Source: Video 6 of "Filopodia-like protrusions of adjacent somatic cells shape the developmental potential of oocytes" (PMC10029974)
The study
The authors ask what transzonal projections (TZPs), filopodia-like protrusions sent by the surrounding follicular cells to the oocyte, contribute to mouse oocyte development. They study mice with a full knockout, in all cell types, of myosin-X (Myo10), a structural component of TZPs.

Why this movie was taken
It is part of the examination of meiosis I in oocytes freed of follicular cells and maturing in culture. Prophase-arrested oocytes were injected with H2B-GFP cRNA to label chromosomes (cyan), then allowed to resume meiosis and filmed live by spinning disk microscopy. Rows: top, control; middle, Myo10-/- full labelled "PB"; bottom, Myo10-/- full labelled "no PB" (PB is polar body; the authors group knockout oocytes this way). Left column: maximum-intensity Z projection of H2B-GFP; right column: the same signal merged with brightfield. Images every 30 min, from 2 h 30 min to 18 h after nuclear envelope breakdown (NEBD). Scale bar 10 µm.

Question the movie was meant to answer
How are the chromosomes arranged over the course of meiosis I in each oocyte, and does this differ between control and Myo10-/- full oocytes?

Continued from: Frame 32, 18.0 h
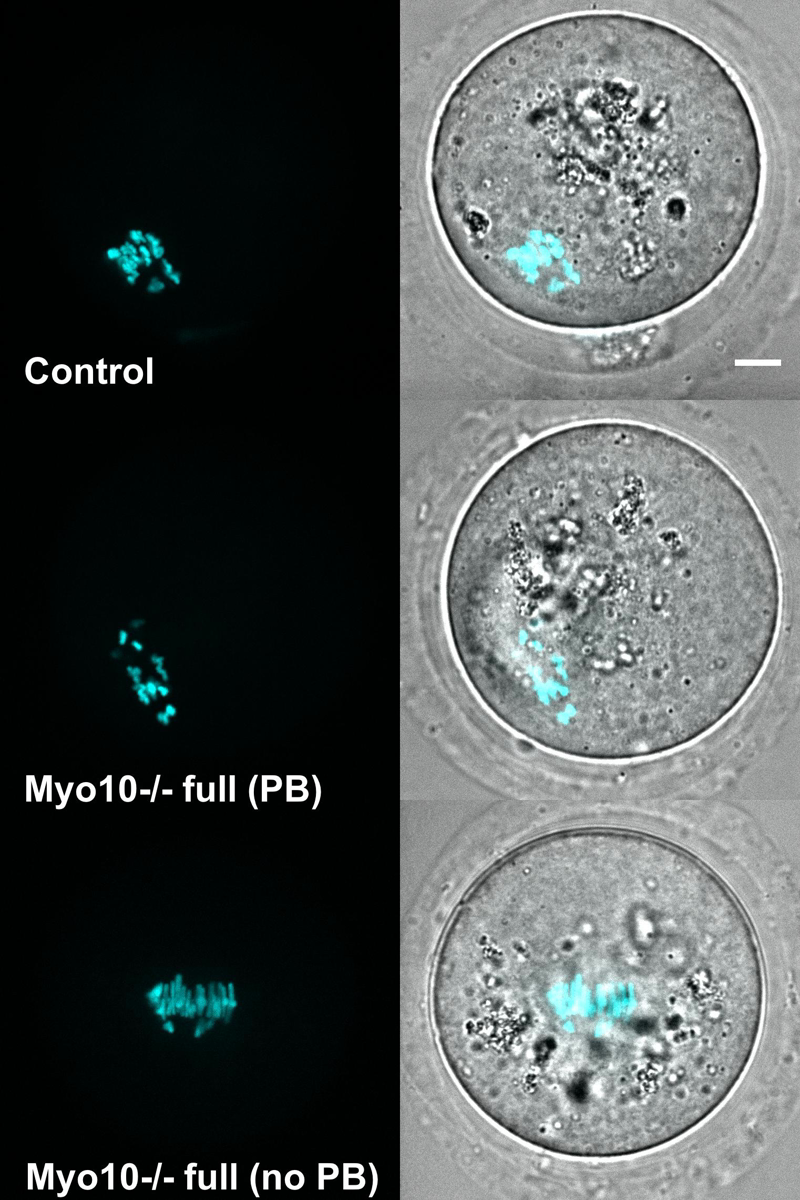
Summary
A mouse oocyte pairs its homologues as bivalents, aligns them on a spindle built without centrioles, moves that spindle to the cortex, then discards one homologue set in a small polar body. H2B-GFP shows all three oocytes in prometaphase at 2.5 h, with scattered bivalents at the cell centre. Bivalents formed rings and unstable bands from 3.5 to 6.5 h, probably as a prometaphase belt tilted and attachments were remade. From about 5 h all three sets moved outward, reaching 15–17 µm off centre by 7.5 h, so the spindles probably migrated in knockouts and control alike. The control held a plate by 7–7.5 h, and the PB-labelled knockout formed a compact band by 8 h. The PB oocyte divided between 8 and 8.5 h and the control between 9 and 9.5 h, each from a plate about 17 µm from the cortex and each extruding a polar body. The control's dyads then gathered near the cortex, probably on a meiosis II spindle, with no second division. The no-PB knockout formed a plate of stretched bivalents at 8.5 h, partly loosened and re-formed it, then stayed in metaphase I to 18 h, its plate returning to the cell centre after 15 h. Anaphase probably failed because separase was not activated, but GFP reports only chromosome position.

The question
The movie answers this partly. Both knockouts, like the control, passed from scattered bivalents (2.5 h) through rings and unsteady bands (3.5–6.5 h) to a plate-like alignment by 8–8.5 h, while moving off centre on a similar schedule (5–7.5 h). The clear difference came later: the control (9.5 h) and PB knockout (8.5 h) segregated two sets, whereas the no-PB knockout kept one metaphase I plate, with occasional stragglers (9.5, 18 h). Losing Myo10 therefore does not prevent alignment or outward movement in these oocytes, and one divided on a near-control schedule. In the authors' tubulin movie of other oocytes, a no-PB knockout likewise keeps a bipolar, off-centre spindle without dividing. Deleting Myo10 only in oocytes left alignment, migration and division normal (PMC8077531), which points toward the follicular side. With one oocyte per group, tilted views and unlabelled spindles, the movie itself cannot give the frequency of arrest, exclude subtle misalignment, or prove that missing TZPs are the cause.

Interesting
First, the no-PB oocyte's bivalents were fine parallel threads by 13.5 h and remained stretched at 18 h without separating. Cohesin probably resists sustained spindle pulling while separase stays inactive. The stretching is clear, the cause is not, since a checkpoint arrest can occur with bivalents attached and under tension (PMC5665484). Imaging securin or cyclin B1 degradation, staining Mad2, and inhibiting Mps1 would distinguish weak APC/C activity from checkpoint signalling.

Second, that oocyte's plate moved out to about 16 µm from the cortex, stayed there for hours, then moved roughly 18 µm back to the centre between 15 and 18 h while nearby granules shifted less. Its spindle may lose cortical anchorage, through altered actin or prolonged arrest. I am fairly sure of the movement, unsure of the reason; the control's meiosis II set also backed off, but only by about 5 µm. Tubulin and F-actin probes, with controls held in metaphase I as comparison, would test this.

Third, the PB knockout's visible chromosomes were strung over about 23 µm at 18 h, perhaps showing poor meiosis II alignment. My confidence is low, because the control was ragged too and the oocyte probably rotated. Fixed three-dimensional spindle and kinetochore imaging, with chromosome counts, in many oocytes would settle it.

